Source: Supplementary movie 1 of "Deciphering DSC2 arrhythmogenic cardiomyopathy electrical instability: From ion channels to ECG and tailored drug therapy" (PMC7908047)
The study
The authors investigate a patient with arrhythmogenic cardiomyopathy who carries a missense variant (R132C) in DSC2, the gene for the desmosomal protein desmocollin 2. They use patient heart samples, cardiomyocytes made from patient stem cells, and zebrafish embryos in which the DSC2 orthologue dsc2l is knocked down with morpholinos.

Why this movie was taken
It is the wild-type, un-injected reference for the zebrafish experiments; companion movies show embryos injected with one of two dsc2l morpholinos. It shows the beating heart of a living embryo 3 days post-fertilization, in a single greyscale transmitted-light view with no fluorescent marker. It was recorded at high speed, 120 frames per second; the file seems to repeat frames (893 frames), so playback timing is uncertain. No clock, scale bar or structure labels are visible in the supplied frames. From such recordings the authors measured the contractile distance of the atrium and the ventricle in ImageJ.

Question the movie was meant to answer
How does the heart of an un-injected embryo move as it beats, in rhythm and in the extent of wall movement, as a baseline for comparison with knockdown embryos?

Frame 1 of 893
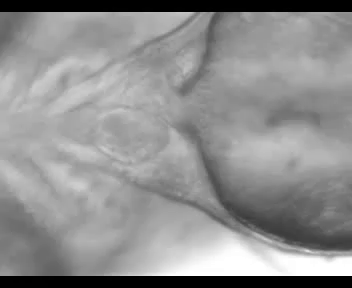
The heart of this 3-day-old zebrafish embryo hangs in the fluid-filled pericardial cavity, the roughly triangular space between the tissues of the head and the large yolk. At this age the heart is a looped tube with two main chambers. In zebrafish generally, pacemaker cells at the venous inflow start each beat, the atrium contracts, conduction slows at the atrioventricular canal, and the ventricle then ejects blood into the outflow tract. Cardiomyocytes pass on the impulse through gap junctions and the force through adhesive junctions, including desmosomes, to which desmocollin 2 belongs. Because this embryo was not injected, its rhythm and wall excursion set the reference for judging what loss of dsc2l does.

One chamber stands out as a rounded profile with a distinct wall around a smooth, slightly darker lumen, which is probably blood. Its thick-looking wall and position toward the head suggest the ventricle, while the atrium probably lies in the less distinct tissue beside it; the coming motion should test this. The rounded lumen fits a chamber that is at least partly filled, but one frame cannot fix the phase of the beat. The pericardial cavity does not look obviously swollen, so there is no clear sign of oedema.

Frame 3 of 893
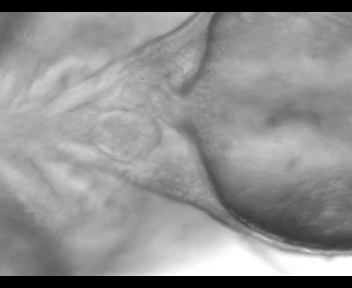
The rounded chamber is contracting. Its yolk-facing wall has pulled toward the head, shortening the profile by roughly a tenth, and the wall nearer the neighbouring tissue has moved slightly inward, while the head-side end stays almost in place. Clear pericardial fluid now occupies the space the wall left. Because one end holds while the other closes in, the chamber is shortening rather than simply being carried along, although some tilt out of focus could contribute.

This fits the ventricle in systole: calcium entering the cardiomyocytes and released from their stores probably drives myosin to pull on actin, and cell junctions pass the force around the wall. The retreating wall also looks broader and better defined, as expected if its cells shorten and thicken, though sharper focus could do the same.

Faint curved edges now show in the tissue beside the chamber near the yolk, perhaps the atrial wall moving, but its phase is unclear. Such a large change within two file frames suggests a fast, active phase, with exact speed uncertain.

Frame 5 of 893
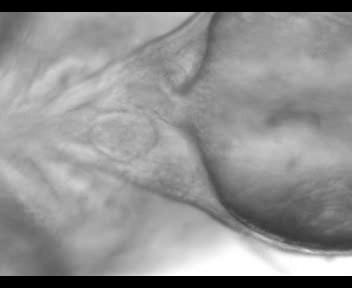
The ventricle is probably reaching the end of systole: it is still shortening, but far more slowly. Its yolk-facing wall draws a little farther toward the head, by just over a third of the earlier step, while the head-side end shifts the same way by a smaller amount. The profile therefore loses only about 3 percent of its length and 2 percent of its width. Roughly two thirds of the wall's step is true shortening and the rest is the chamber being carried headward, perhaps by recoil or by pull from the outflow tract. Following one edge alone would overstate contraction slightly.

Beside the ventricle, toward the yolk, a smoother and slightly darker area with a clearer rounded border has emerged, and its yolk-side edge appears to have moved outward. This is probably the atrium filling with blood from the veins. An atrium expanding while the ventricle is contracted would fit the alternation that atrioventricular delay produces, and it supports the earlier chamber assignment. The border is faint, however, and a shift in focus could also reveal it.

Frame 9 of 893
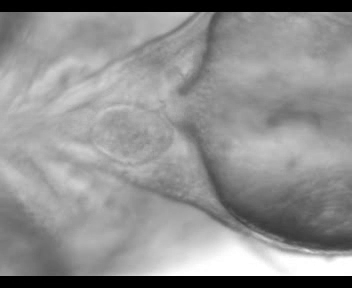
The ventricle has passed from the end of systole into filling, probably as the atrium contracts and pushes blood into it. Its profile has grown by roughly a fifth in both length and width. The head-side end moves only slightly while the yolk-facing wall swings back toward the yolk, so this is real expansion rather than the whole chamber being carried. The length grows in two nearly equal steps, whereas most of the widening comes in the second, as the wall facing the atrium bulges outward.

Halfway through, when the ventricle is only half re-expanded, the atrial area has already begun to pale from its yolk-facing side. The border between the chambers blurs and a grey patch bridges them, perhaps blood crossing the atrioventricular canal, although fast wall motion could look the same.

By the end the lumen is darker and more mottled, as expected if blood cells have entered, and the yolk-facing wall looks thinner, consistent with relaxed cardiomyocytes being stretched. Falling cytosolic calcium would let myosin release actin and make the wall compliant. The darker area taken for the atrium has faded and lost its rounded border. This reciprocal change strengthens the chamber assignment and suggests atrial emptying, although the atrium's faint edge could also have left focus.

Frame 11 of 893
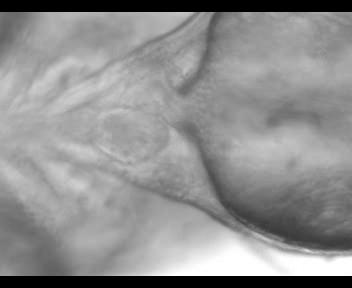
The ventricle has switched from filling back to contraction, so a second systole is probably under way. Its profile has shortened by about 6 percent and narrowed by about 8 percent. The yolk-facing wall and the wall facing the presumed atrium do most of the moving, the head-side end draws in slightly, and the opposite wall barely moves. Opposite ends converging argues for active shortening rather than the whole chamber being carried, as a new impulse raises calcium and re-engages myosin around the wall. The lumen has lost its mottling, which fits blood being expelled, though motion blur or compression could also smooth it.

Between the atrial area and the yolk, the bright gap has turned greyer and a faint curved edge has appeared, perhaps the atrium beginning to refill.

Systole returns within about ten file frames. At a true 120 frames per second that would mean an implausibly fast heart for this stage, so the file has probably skipped recorded frames, and peak excursions may be missed.

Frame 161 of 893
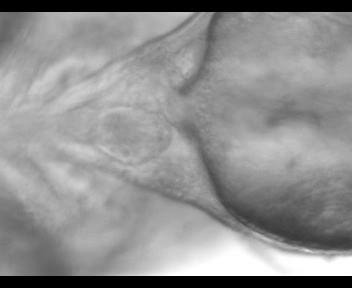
The heart is still beating with the same mechanical pattern fifteen beats later, as expected of an embryo whose pacemaking, conduction and cell-to-cell coupling are intact. No beat is dropped or added in between, and each atrial cycle is matched by one ventricular cycle. The ventricle is again at the very start of systole, marginally fuller and with a darker lumen than before, because this beat is caught slightly earlier in its cycle. In the beat just completed it shortened toward the head, stayed small, then refilled rapidly with mottled, probably blood-filled contents, its length and width each changing by about 16 percent.

The presumed atrium darkened and spread beside the contracted ventricle, then faded as the ventricle filled. The return of this alternation on every beat supports one atrial beat driving each ventricular beat.

The ventricular wall keeps its smooth outline and the pericardial cavity has not swollen. The junctions are probably carrying the repeated load without visible failure, though timing differences much smaller than one image step would not show.

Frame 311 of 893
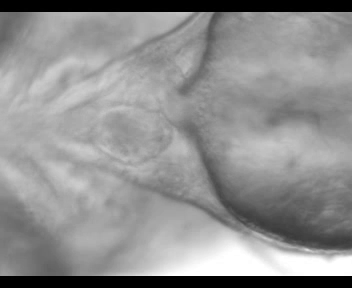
The heart is holding a steady state: another fifteen beats later, the ventricle is again at the start of systole with nearly the same size, outline and position as before. Its lumen is slightly more mottled, probably because blood cells are distributed differently in this beat. Similar emptying and refilling imply that calcium release and re-uptake, myosin force and venous return remain balanced from beat to beat.

In the latest beat the ventricle shortened over two steps, stayed small while the presumed atrium darkened and spread toward the yolk, then refilled in one abrupt step as that area paled. Such sudden filling points to atrial contraction more than slow passive inflow. Ventricular length changed by about 18 percent and width by about 16 percent, with no sign of weakening.

The intervening beats follow one another without a gap or an extra beat, and their wall excursion stays constant, so the matching phase here reflects a genuinely regular rhythm. With about five distinct images per beat, only timing differences of a few percent of a cycle could be hidden.

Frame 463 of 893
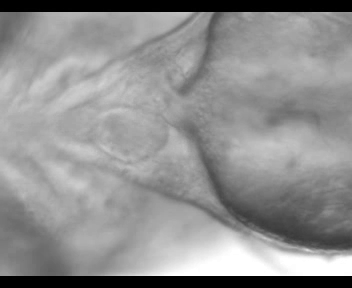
The ventricle is again in systole and is slightly smaller than when last seen, with a paler, smoother lumen. This is probably a later moment in ejection, not weaker filling, because one step earlier it had reached its usual full size with a dark, mottled lumen, probably blood. In the beat just completed its length changed by about 18 percent and its width by about 16 percent. It shortened while the atrial area darkened and spread, then expanded mostly in one step as that area paled.

During this refilling, the border between the chambers blurred and a grey patch seemed to bridge them, perhaps blood crossing the atrioventricular canal, although motion blur could mimic it. That would fit atrial contraction driving most of the filling.

Wall outline, chamber position and pericardial space are essentially unchanged, so excitation and contraction remain coupled without visible fatigue. About fifteen more beats separate this view from the last, one ventricular beat for each atrial beat and none missing, and the small change in phase builds up gradually rather than through a single early or late beat.

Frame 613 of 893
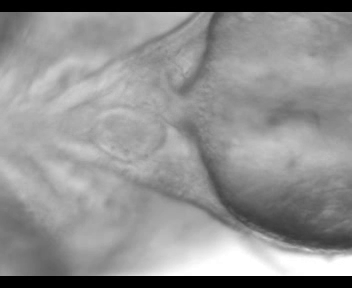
The heart is still in the same steady state: the ventricle is again in systole, marginally smaller than when last seen, which fits catching ejection slightly later. In the latest beat it contracted headward and stayed small while the atrial area darkened. It then refilled in essentially one step and held near full size, its lumen dark, probably with blood, before the next contraction shortened it by nearly a tenth. That hold probably includes the atrioventricular conduction delay, which lets atrial blood enter before ventricular calcium rises and myosin engages.

The ventricle never closes completely. Its outline loses about 18 percent in length and 16 percent in width, about 30 percent of its area, and a lumen remains at its smallest size. Because the wall thickens inward during systole, the outer outline probably underestimates the blood ejected.

Excursion, wall contour and pericardial space show no progressive change, so junctions and contractile machinery appear to tolerate repeated loading. The fifteen beats since the last view include no skipped or premature one.

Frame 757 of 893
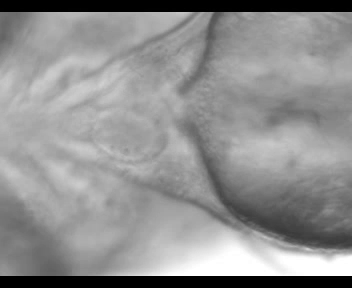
The ventricle is now refilling, with the atrium probably in contraction, rather than ejecting as in the previous frame. Its length is about halfway between its smallest and fullest size, and its lumen is still smooth. The atrial area has paled, and its yolk-facing edge has withdrawn so that clear fluid replaces it. That inward pull favours active atrial shortening over a mere loss of focus.

The border between the chambers blurs, and a grey patch bridges them. The same blur came one beat earlier, just before the ventricle became full and mottled, so it recurs at this phase. This modestly supports blood crossing the atrioventricular canal, though fast wall motion could still cause it.

In the latest beat ventricular length again changed by 15 to 20 percent. It shortened in three steps, the last of them small, and began refilling at once, with no hold at its smallest size caught among these images. The different phase here is not irregularity: about fourteen and a half beats have passed, as the steady period predicts. Stable excursion and an unswollen pericardial cavity still indicate intact coupling of excitation, force and cell adhesion.

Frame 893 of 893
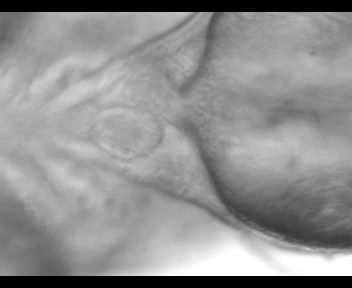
The ventricle is back in late systole while the atrium probably refills, the opposite phase to the previous view, so the wild-type heart ends with the two chambers still alternating. The ventricle's yolk-facing wall has drawn headward, about three quarters of its usual travel, and its outline is compact and sharp. The atrial area has darkened and again reaches the yolk, with a curved edge beside it, as expected if venous blood is entering a relaxed atrium.

In the latest beat, the atrial area paled while the ventricle was still small. The ventricle then expanded abruptly with mottled, probably blood-filled contents and has since shortened over two steps, the second the larger. That order supports atrial contraction driving filling, followed by a conduction delay before ventricular myosin engages, although the coarse sampling limits timing.

Ventricular length and width again changed by about 17 percent, without visible oedema or loss of excursion. This gives a stable mechanical baseline for the dsc2l knockdowns; it shows sustained contraction but cannot reveal electrical activity or desmosome structure directly.

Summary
The heart of this un-injected 3-day embryo works as two pumps in series. The atrium receives venous blood and fills the ventricle, which ejects it a moment later. In frames 1–5 the ventricle shortened as the presumed atrium darkened and spread. At frame 7 the atrial area was paling and the ventricle half re-expanded; by frame 9 the ventricle had reached its fullest size, with mottled contents that are probably blood. It was contracting again by frame 11. Calcium-driven myosin force, passed from cell to cell through junctions, probably produces each stroke; the movie shows only the motion.

The same cycle repeats through the whole file, about 89 beats at ten file frames each, with similar wall excursion and no visible oedema. Because the beat drifts slowly against the image steps, the beats together fill in one cycle. Ventricular shortening takes about half of it, the chamber then stays small briefly, and filling takes only about a quarter. Slow flow in systole and rapid flow in diastole have also been measured in other 3-day zebrafish hearts (PMC8284633). Real time is uncertain. If the file plays near 30 frames per second, the rate would be about 3 beats per second, at the upper end of the 120–180 per minute given for zebrafish (PMC8533103).

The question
The movie answers this largely, for one embryo. The rhythm is regular: no beat is dropped or premature, the timing of successive beats varies by no more than a few percent of a cycle, and atrium and ventricle share one period, one ventricular beat per atrial beat. This is a meaningful result, because the companion ATG-morphant movie, examined in the same way, shows two atrial cycles for each ventricular cycle early in the recording. Finer timing and the true heart rate remain unresolved.

Ventricular excursion is clear. In a typical beat the outline loses about 18 percent of its length, 16–17 percent of its width and 31 percent of its area, the same in the first, middle and last third of the movie. Atrial wall excursion is not reliably measurable because its border is faint, but its brightness swing does not decline either. As one embryo without a scale, this is a relative baseline, and it shows no electrical activity.

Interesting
First, contraction is asymmetric (frames 5 and 9). The yolk-facing and atrium-facing walls do nearly all the moving, while the head-side end and the opposite flank hardly move. The corner where the chambers meet is drawn headward and away from the atrium while the atrial area darkens, so ventricular contraction may help draw blood into the atrium. The asymmetry is fairly certain; the suction is a guess. Light-sheet imaging of labelled myocardium, with the ventricle optogenetically silenced, would test whether atrial filling falls.

Second, the ventricle does not lengthen until the atrial area begins to pale, and then fills within about a quarter of a cycle (around frames 311, 463 and 757). This suggests that little early passive filling occurs and that filling depends on atrial contraction. Confidence is moderate, because atrial timing rests on brightness and the order of onset differs by only about a twentieth of a cycle. Tracking fluorescent red cells at the full frame rate, with and without atrial silencing, would test it.

Third, a lumen remains visible at the ventricle's smallest size (frames 5 and 605), perhaps leaving contractile reserve. Confidence is low, because a single plane cannot give volume. Three-dimensional volumes before and after adrenergic stimulation would show whether the ventricle can empty further, and whether dsc2l knockdown reduces that reserve.

